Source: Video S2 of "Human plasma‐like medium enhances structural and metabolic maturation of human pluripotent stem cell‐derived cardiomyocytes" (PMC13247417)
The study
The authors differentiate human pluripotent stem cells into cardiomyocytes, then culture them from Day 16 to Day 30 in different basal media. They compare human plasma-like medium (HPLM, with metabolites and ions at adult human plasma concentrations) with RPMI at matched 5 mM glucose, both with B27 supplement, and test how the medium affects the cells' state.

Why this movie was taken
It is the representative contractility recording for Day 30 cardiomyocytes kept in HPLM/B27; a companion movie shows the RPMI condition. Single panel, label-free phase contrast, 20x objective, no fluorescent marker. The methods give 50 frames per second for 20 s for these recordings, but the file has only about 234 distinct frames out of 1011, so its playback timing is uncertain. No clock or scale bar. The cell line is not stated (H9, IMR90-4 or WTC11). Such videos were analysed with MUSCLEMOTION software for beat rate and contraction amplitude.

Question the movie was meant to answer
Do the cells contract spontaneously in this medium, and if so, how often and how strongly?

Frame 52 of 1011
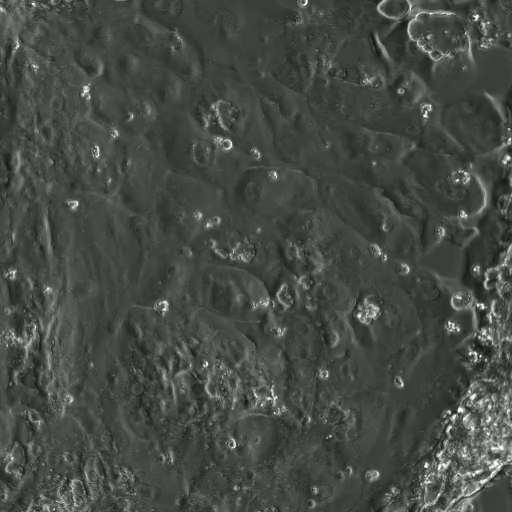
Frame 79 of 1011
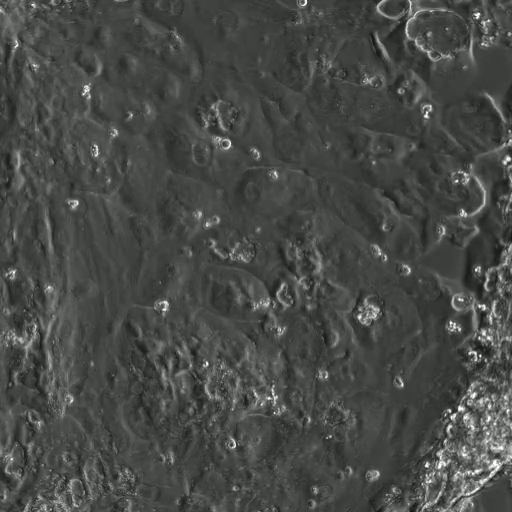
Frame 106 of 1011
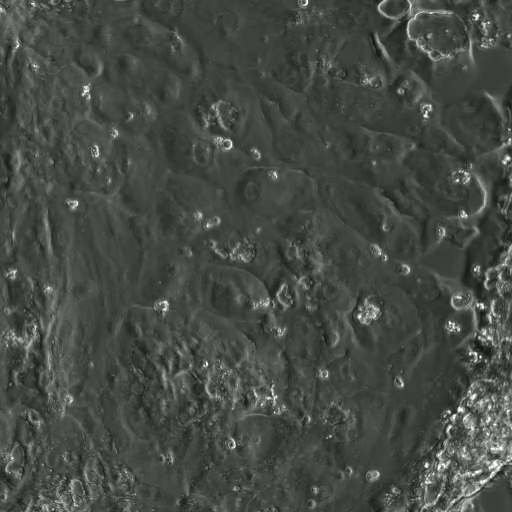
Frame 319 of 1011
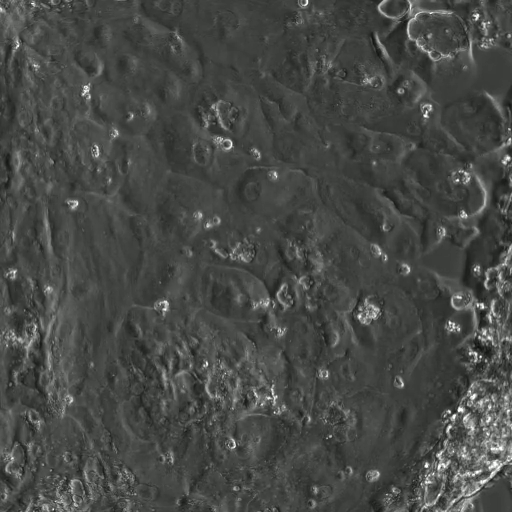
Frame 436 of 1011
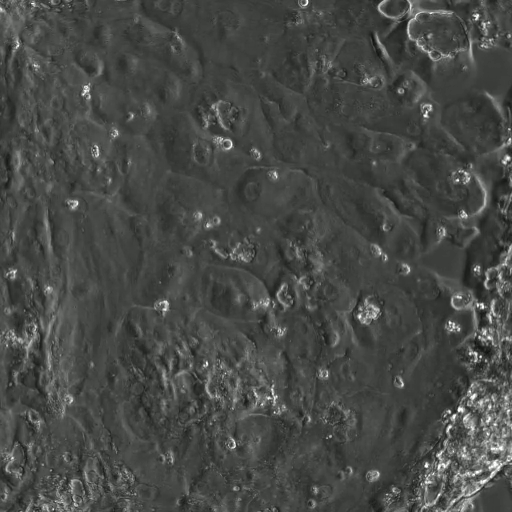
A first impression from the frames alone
The island's beat seems timed from the previous sheet beat: the sheet may reset its pacemaker each cycle. From the onsets in the notes, the island fires about 86, 86, 72, 93, 80, 83, 87, 87 and 87 frames after the preceding sheet onset. Its own beat-to-beat intervals scatter more, about 104, 106, 92, 126, 94 and 108 frames, then 105-109. The early beat near frame 335 is followed by a long island interval of about 126 frames and then a short one of about 94, and by the last three beats the delay is back at 86-87. A free-running second pacemaker would keep the phase shift after an early beat. A return to the old phase, with apparent over- and undershoot, is what is expected if each sheet contraction (by current or by the stretch it imposes) restarts the island's diastolic clock. The island would then be an intrinsically faster oscillator held back by the sheet, and its 'lead' would really be a delayed response. With nine cycles, one large perturbation and onset errors of a few frames, the damped return is suggestive only.

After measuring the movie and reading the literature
Early island beat is followed by extra contraction
A small clump of lab-grown human heart cells beats just before the sheet around it, and the one time it beat unusually early it shortened a second time right after the sheet contracted, as if the sheet had triggered it again.

No test on this movie can show cause: there is no voltage signal, no perturbation and only one early beat. What follows rests on one island, ten island beats and nine complete sheet cycles.

The sheet beats like a metronome, every 105.6 frames with about half a frame of scatter. The island contracts before it in 10 of 10 beats, usually by 14-24 frames. The first reader's timing holds: one beat comes early (335), the next interval is long (125), the following one short (95), and the old phase returns.

Does the sheet set the island's clock? The island is probably not free-running, since shuffling its intervals seldom gives so stable a phase, although one bootstrap test is weaker at 7.9%. The sheet ignores the early beat, so there is no sign that the leading island drives it. But the test of reset did not come out in its favour: the previous sheet beat predicts the island no better (5.8 frames) than the next one (5.5) or a fixed clock (5.6). And the early beat itself, 71.7 frames after the sheet rather than 81-92, breaks strict reset in 1 of 9 cycles.

The early-beat cycle holds something the first reader missed. In the other eight cycles the island shortens and the contracting sheet then pulls it open for about 40 frames. In this one the island has largely relaxed when the sheet fires; it is pulled open, then 7-10 frames after sheet onset starts to shorten while the sheet is still contracted. The excess motion has the inward pattern of an ordinary beat (r 0.87, gain 0.61). Adding ordinary beat and stretch templates, fitted without the tested cycle, leaves 0.07 unexplained here and at most 0.02 in the other eight. Against a full second beat, it is about three times slower than usual, and its 33-frame lead lies outside the range used for fitting.

The simplest reading is that the island, recovered for once, was re-triggered. The long interval then splits into about 41 and 84 frames, the second like the usual sheet-to-island delay. Phase response curves of human iPSC-CM spheroids show the same rule, though the phase here (0.31-0.37) lies just below their reported threshold (0.38-0.71). Chance triggered activity and nonlinear recoil remain open; so does current against stretch.

The paper gives only beat rate and amplitude. None of three other movies showed a locked leading focus. This is a modest new case of known behaviour. Pacing the sheet at varied phases while imaging island voltage, with and without gap-junction block, would decide.

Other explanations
1. Regular outside clock with jitter, driving both. For: next-sheet and fixed-clock models predict as well or slightly better (5.5, 5.6 against 5.8); it needs no reset to explain the return of phase. Against: does not explain the extra shortening. 30% as the account of the timing.
2. Free-running pacemaker. Against: shuffle 0.6-1.4%; but bootstrap lead-SD test is only 7.9%. 7%.
3. Extra shortening is triggered activity of the island, near the sheet beat by chance. For: follows a premature beat; slower and smaller. Against: chance of starting within about 10 frames after sheet onset is roughly one in ten (inference). 20% of the event.
4. Passive recoil of a relaxed island, nonlinear in its state. For: the opening starts from a more relaxed state and peaks early; second shortening is slow. Against: inward field like an active beat, sheet still contracted, linear superposition fails by 0.07 against 0.02 elsewhere. 15% of the event.
5. Island drives the sheet. Against: sheet unmoved by the one early beat. Very unlikely, from one event.
6. Codec, drift, misread onsets. Against: sub-frame agreement, no keyframe in 335-405. Rejected.

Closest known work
Nearest: PMC12900431 (opened in passages). Light-stimulated human iPSC-CM spheroids give phase response curves (early stimuli prolong or do nothing, later ones trigger), entrainment and a modulated-parasystole model. Same: human beating cluster and phase-dependent response. Differs: imposed pulses and voltage imaging. Left as new: only a spontaneous example, where a neighbouring sheet is the possible stimulus and visibly stretches the cluster.
PMC5684290 (passages): model in which the more stable rhythm sets the pace. Differs: in silico.
PMC5797104 (passages): theory of mechanical entrainment; reports pacing taking about 15 min. Differs: no single-beat capture.
PMC9541716 (passages): imposed stretch speeds beating of murine cultures.
PMC8178324 and PMC11358004: abstracts seen in search only.

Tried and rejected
Regression on sheet and own previous beat: cannot separate previous-sheet, next-sheet and fixed-clock references. Over- and undershoot as phase-map evidence: slope SE spans zero for 95% limits with all beats; -0.39 +/- 0.15 with the early beat excluded as target rests on the same one perturbation. Block map of pre-sheet motion: only the island corner leads consistently. Lag zones in Video S4 were cell-free. First calcium lag script failed on array shape, rerun as a check. Searches in checks found no sheet-evoked capture of a cluster.

